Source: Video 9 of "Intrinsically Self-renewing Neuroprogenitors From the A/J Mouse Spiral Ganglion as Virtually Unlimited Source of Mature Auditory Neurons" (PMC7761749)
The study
The authors culture progenitor cells from the spiral ganglion (the auditory neurons of the inner ear) of newborn A/J mice, differentiate them, and compare them with human fetal sphere-derived auditory neurons and with mouse explants, including their calcium signals when given glutamate, ATP or kainate.

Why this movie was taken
It belongs to the comparison set using spiral ganglion explants (also called cochlear explants) from C57Bl6/J mouse pups, postnatal day 5. By file order the stimulus is 100 µM kainate; no label in the frames confirms this, and sister movies use glutamate and ATP. The tissue was loaded with the calcium-sensitive dye FLUO-8 for 45 min at 37°C. Single panel: the grey image shows the explant and surrounding cells; the blue to magenta overlay is taken to be the FLUO-8 signal, magenta marking cells with calcium mobilisation. The methods state one picture per second for 3 min; about 226 distinct frames are in the file. No clock or scale bar is visible, and the time of stimulus addition is not given.

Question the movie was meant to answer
Does the calcium signal in the explant and surrounding cells change when the stimulus is given, and if so, where and when?

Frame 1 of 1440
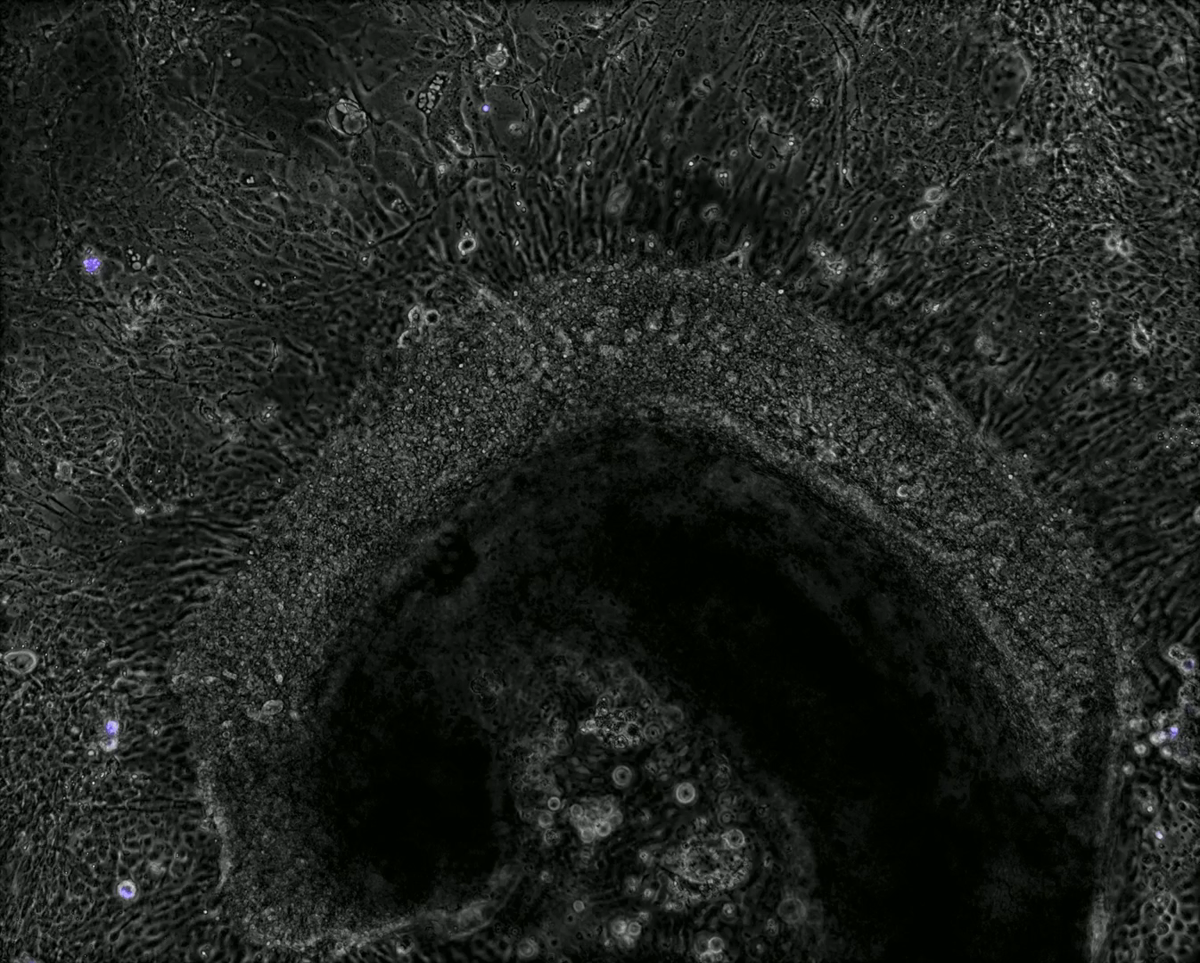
The explant is a curved piece of P5 mouse cochlea that keeps its spiral shape: a thick core too dense to pass much light, a rim of tightly packed small cells, and a carpet of flat, elongated cells that have probably migrated out and aligned radially from its edge. In such cultures the carpet is usually Schwann and satellite glia plus fibroblasts, with spiral ganglion neurites running among them, but nothing here labels cell type.

In the cochlea, hair cells release glutamate onto AMPA-type and kainate receptors of spiral ganglion neurons. Kainate, the probable stimulus, opens these channels and desensitises AMPA receptors little, so neurons should stay depolarised and take up calcium, mostly through voltage-gated channels. Glia could respond through their own receptors, or secondarily to transmitter or ATP released nearby. FLUO-8 reports that rise.

For now the tissue looks quiet. Only a handful of scattered cells outside the rim carry FLUO-8 signal above the display threshold, several of them rounded and bright-edged. These are probably stressed or dying cells with high resting calcium, or cells that took up more dye, rather than responders. The rim and carpet show no signal, which suggests low resting calcium, although the thick core could hide fluorescence from its deeper cells.

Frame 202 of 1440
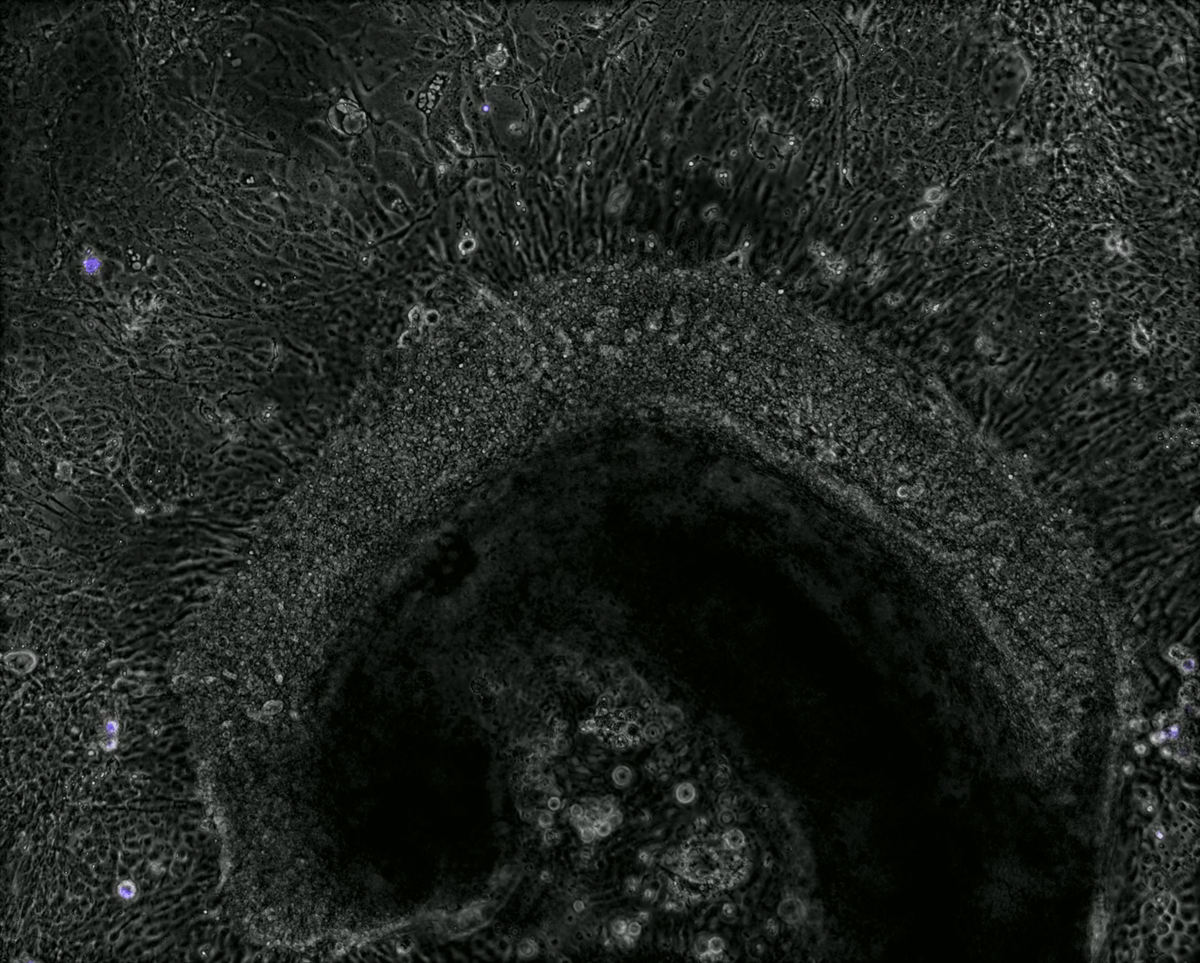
The explant stays at rest: across the first five camera images no new cell in the rim or carpet rises above the FLUO-8 display threshold. The file holds each camera image for about 50 frames, so this stretch is only about four seconds at the stated one image per second, or about 25 seconds if the file's few images were spread over the stated three minutes. The scattered cells outside the rim keep their signal, apart from one lit cell beside the flank opposite the cluster, which fades slightly.

Over so short a stretch, steady signal fits damaged or heavily dye-loaded cells but cannot prove it, since a healthy cell may also take seconds to tens of seconds to clear a calcium rise. In the intact cochlea before hearing onset, supporting cells release ATP spontaneously and set off calcium waves through their neighbours. No such wave appears here, though small, brief or infrequent events could be missed. Kainate has probably not yet reached the tissue, and these images serve as a short baseline.

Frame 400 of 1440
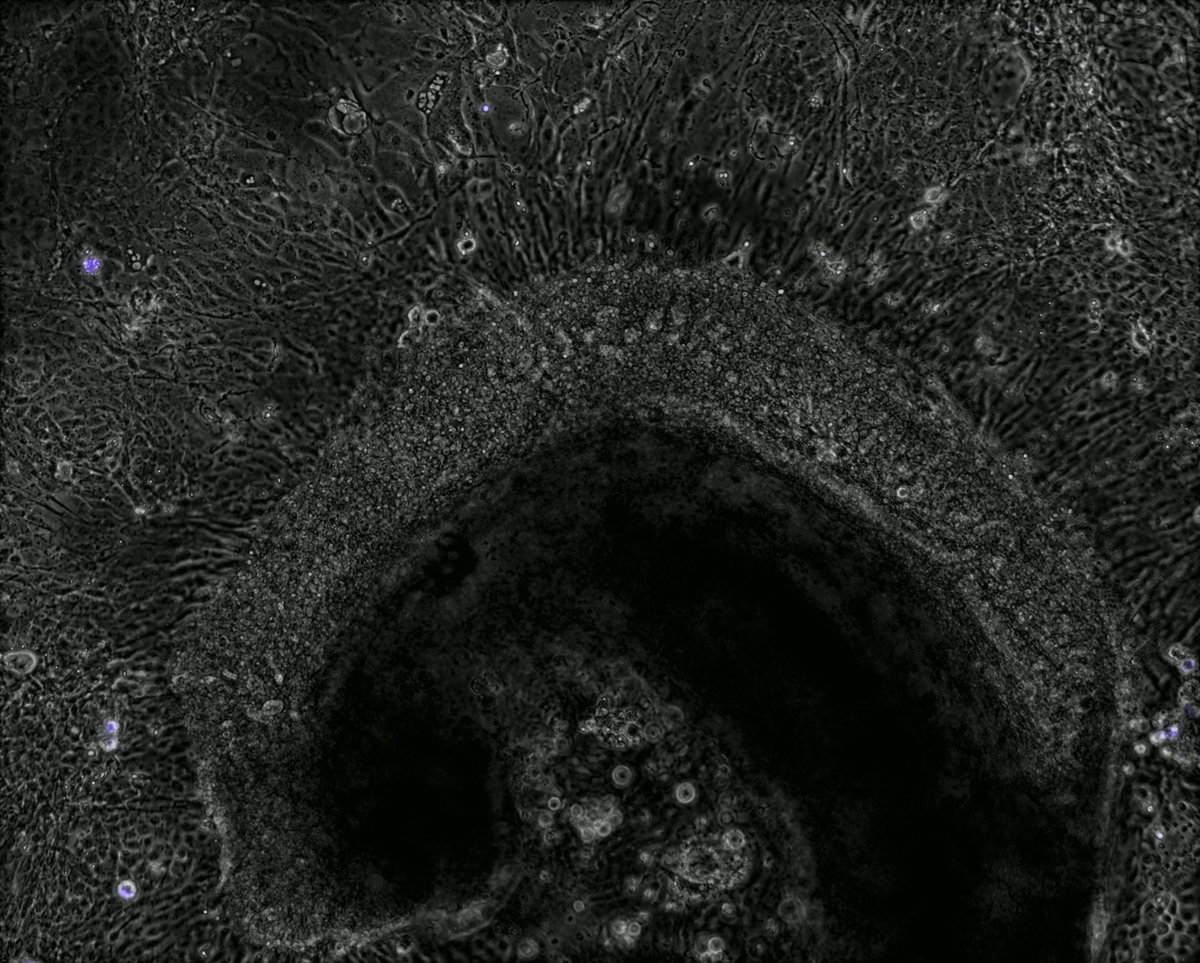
The rim and carpet remain at rest, but one cell in the cluster beside the explant's outer flank begins to raise its calcium. This stretch covers four image intervals. The cell's FLUO-8 signal stays within faint flicker until the last image, where it climbs to about three times its previous level. The other scattered cells hold steady or drift slightly, so illumination or focus is unlikely to explain a rise in this cell alone.

Kainate opens its receptors within milliseconds, and neurons usually show the calcium rise within seconds of the drug arriving. A single early riser could be the first cell reached by the drug, a spontaneously active cell, or a stressed cell losing control of its calcium. The silent rim and carpet suggest that kainate has either not arrived or does not drive most visible cells. A response confined to neurons inside the opaque core, or too weak to pass the threshold, would go unseen.

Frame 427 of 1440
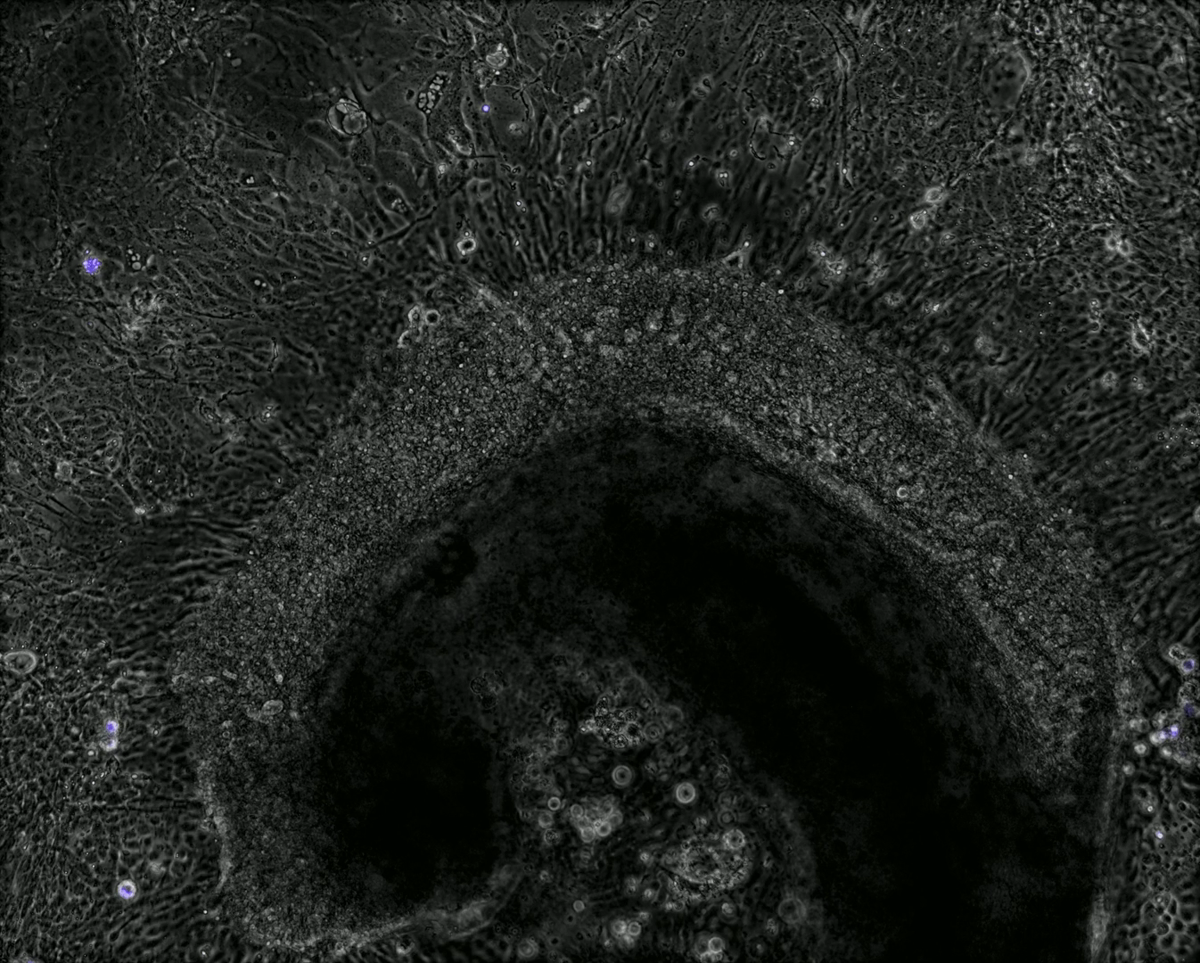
The culture shows no change here because both frames carry the same camera image, so no biological time passes. The single rising cell in the outer-flank cluster stays as it was and the rim and carpet remain below the FLUO-8 threshold, so this stretch cannot say whether a response is spreading.

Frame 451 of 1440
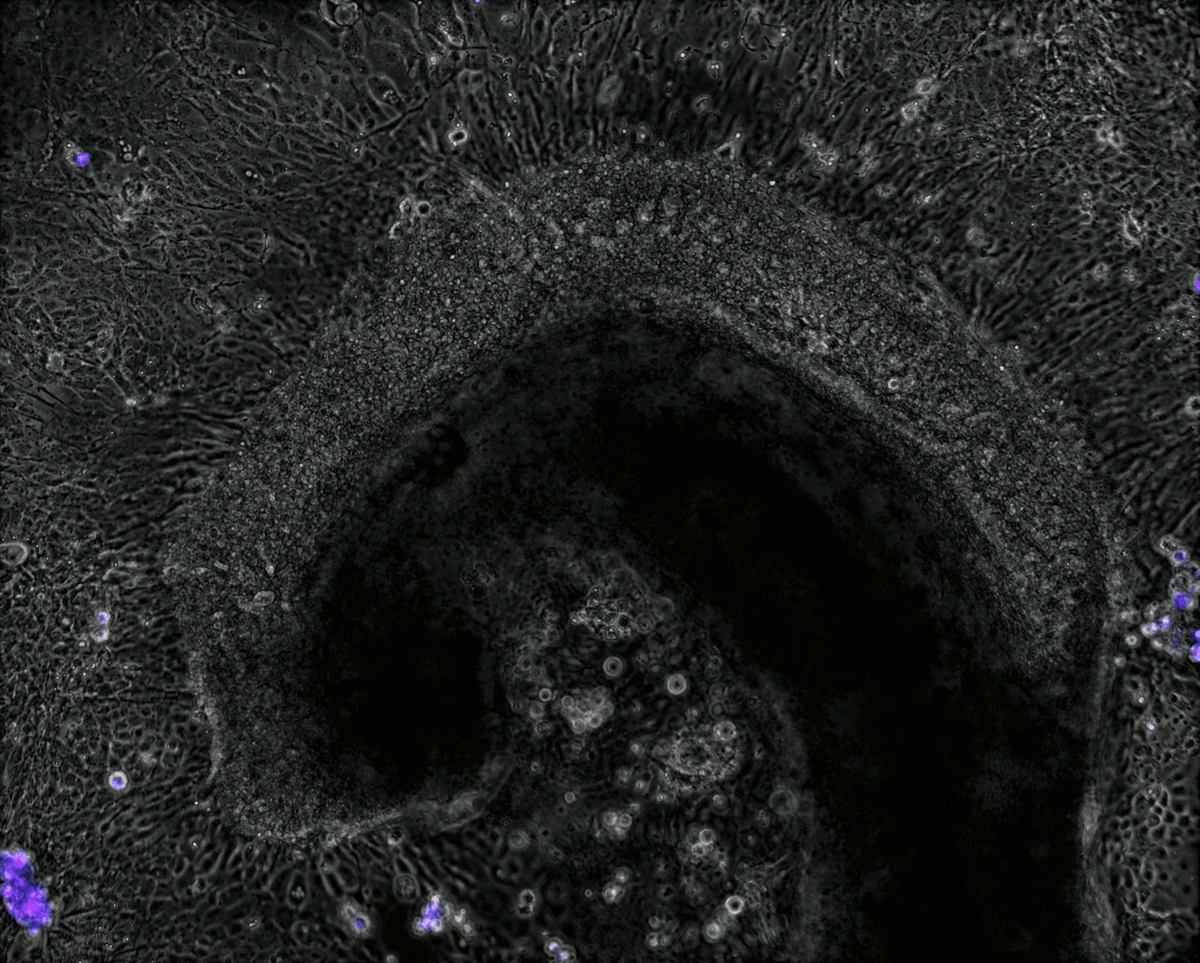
A cell in the outer-flank cluster now raises its calcium steeply, while the rim and radial outgrowth still show nothing above the FLUO-8 threshold. It is the cell that had begun to climb one image earlier, and its signal grows about sixfold within one image interval. Lit cells elsewhere, such as the isolated one far out in the carpet, change little, so a shift in focus or illumination cannot explain it.

In the same interval the whole culture jumps relative to the camera, explant and carpet together, so this is a moved dish or stage and not tissue contraction. The strongly lit clump and smaller lit cells beyond the explant's lower edge were outside the earlier view and cannot be counted as recruited.

Adding kainate by hand could have knocked the dish, so this may be the moment of stimulation. The first riser started before the movement was recorded, however. Either the drug was added slightly earlier and the dish moved afterwards, or this cell was already active or failing and its rise is not due to kainate.

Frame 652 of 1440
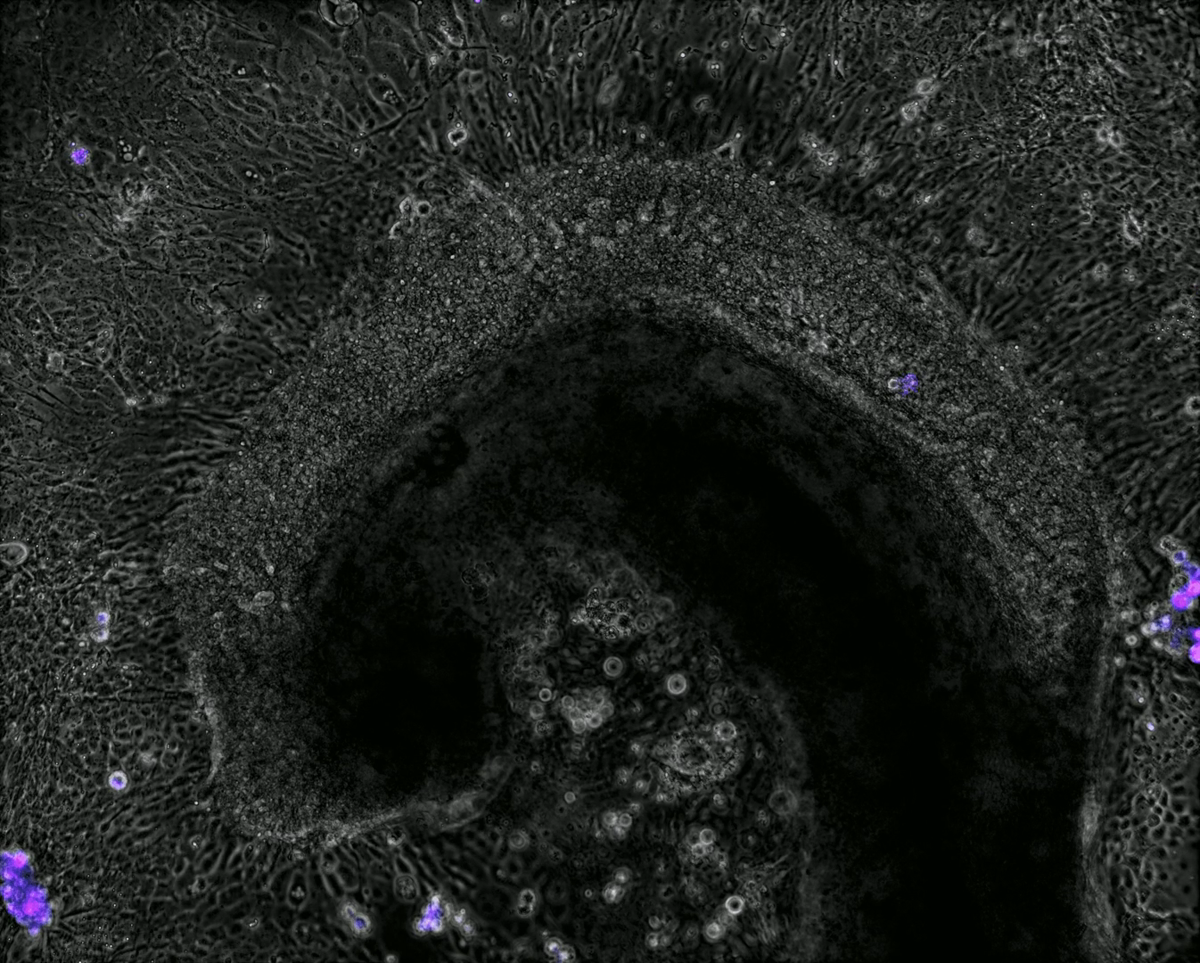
One cell inside the rim fires a calcium transient soon after the dish movement. It is dark in the first image after the jump, faint in the next, near its maximum in the two after that, and back to a little over half of its rise by the fifth. At the stated one image per second the rise takes about three seconds. The lit patch is about twice as wide as its rounded neighbour, so it may be a large cell such as a neuron soma, or a deeper cell seen out of focus.

In the outer-flank cluster, the first riser reaches a high plateau within one image and its neighbours on the side away from the explant follow over the next one to three. A lit cell below the explant's lower edge peaks briefly one image after the jump. The view holds still, so these are calcium changes. A lit rounded cell at the field's margin vanishes outline and all, so it was carried off, probably by moving fluid.

This early group fits a stimulus arriving around the movement, with kainate depolarising a few sensitive cells. ATP release from mechanical disturbance could look similar. The rest of the rim and carpet stays below threshold.

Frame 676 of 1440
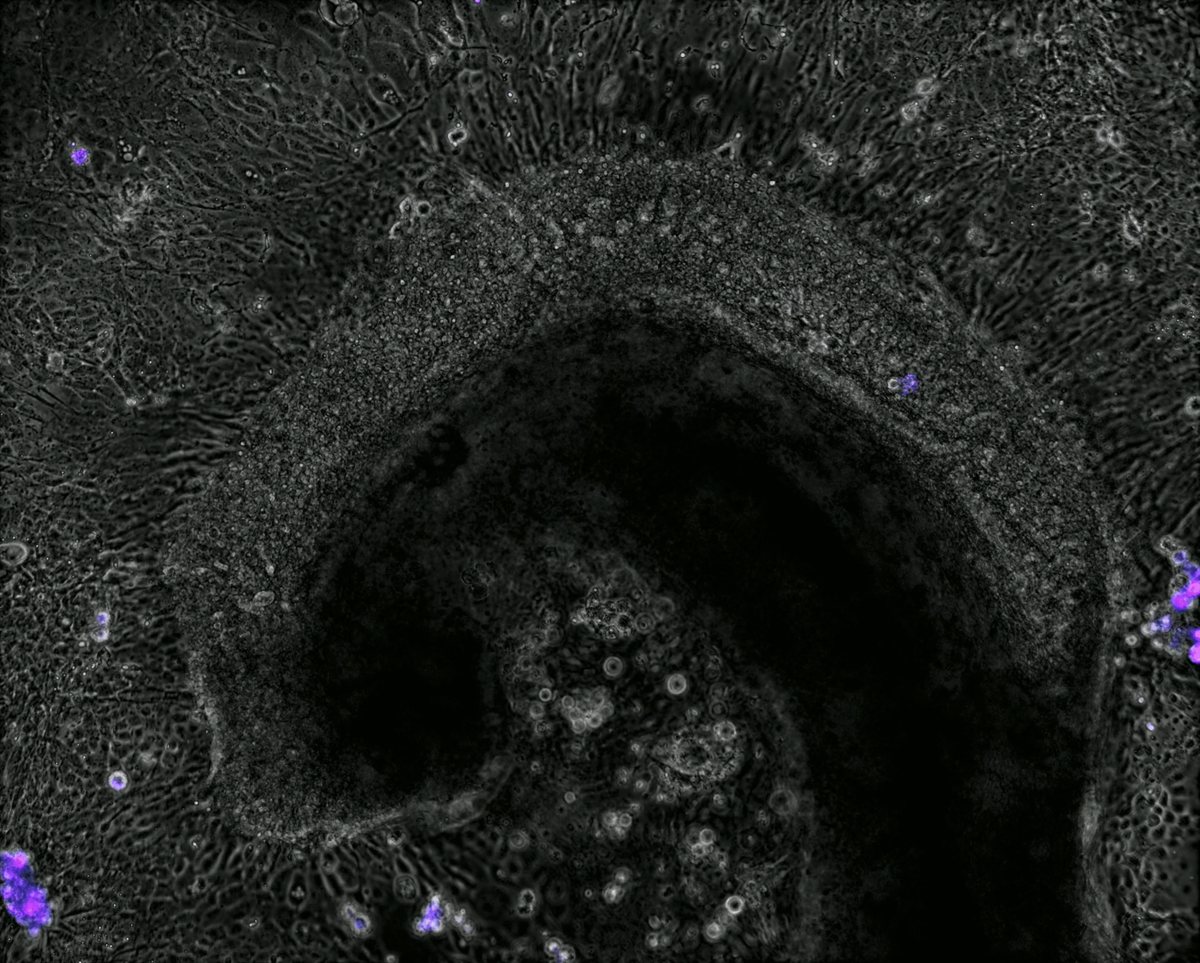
The rim cell and the outer-flank cluster show the same calcium signal as before because both frames carry the same camera image. No biological time passes, so the stretch says nothing about how long the rim cell can hold its calcium or whether its neighbours will be recruited.

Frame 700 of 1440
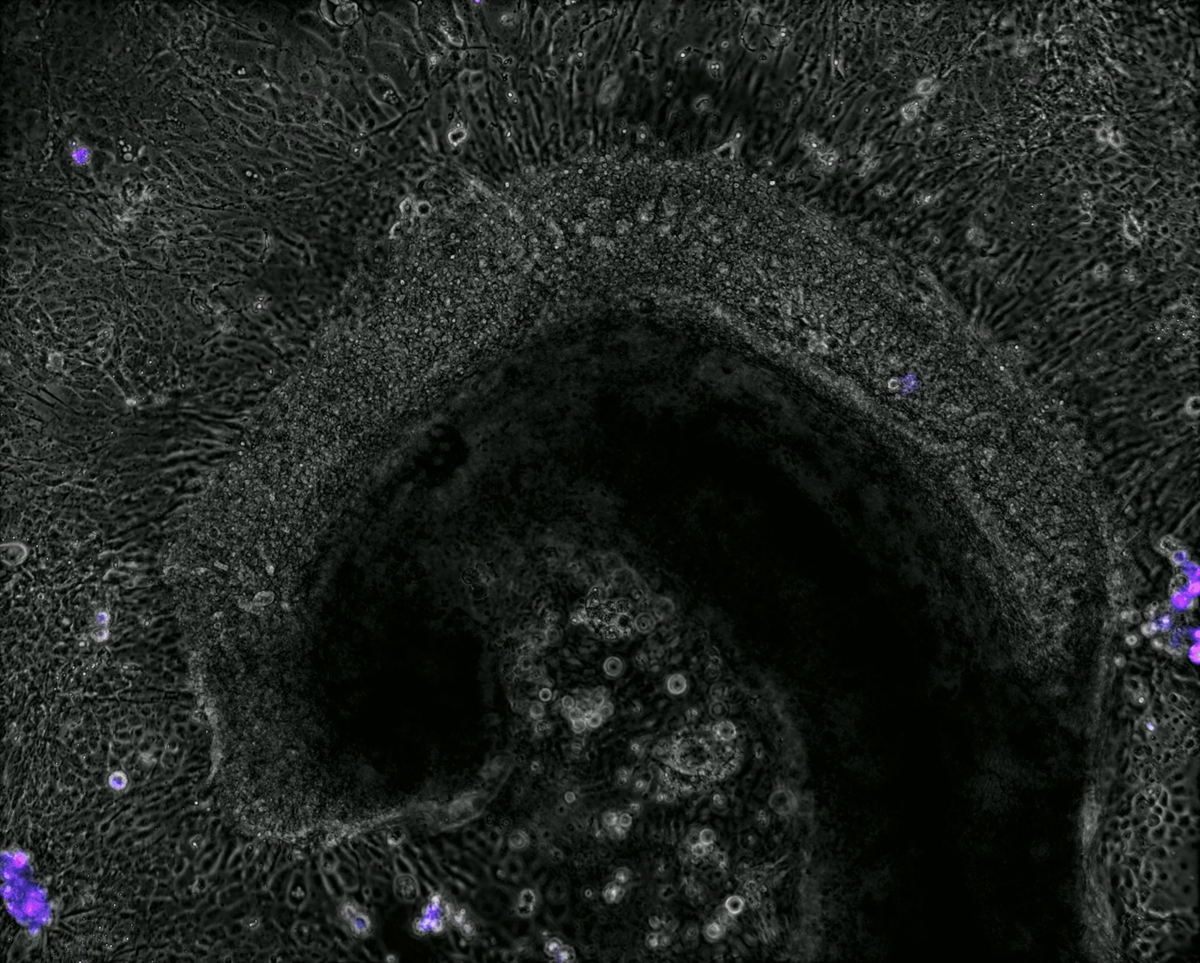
The rim cell is bringing its calcium down. Over one image interval its FLUO-8 signal falls from a little over half to about two fifths of its peak rise, continuing the decline that began two images earlier. The outer-flank cluster and the isolated cell far out in the carpet hold steady, so dye bleaching or dimming across the whole field cannot explain the fall.

No washout is marked, so kainate, if it was added, is probably still present. The fall would then mean that calcium entry is shrinking, for example as voltage-gated calcium channels inactivate, while pumps, exchangers and mitochondria keep removing calcium. The recovery makes irreversible calcium overload less likely for this cell, though dye leaking from an injured cell could look similar. No other rim or carpet cell crosses threshold, so the visible response remains sparse.

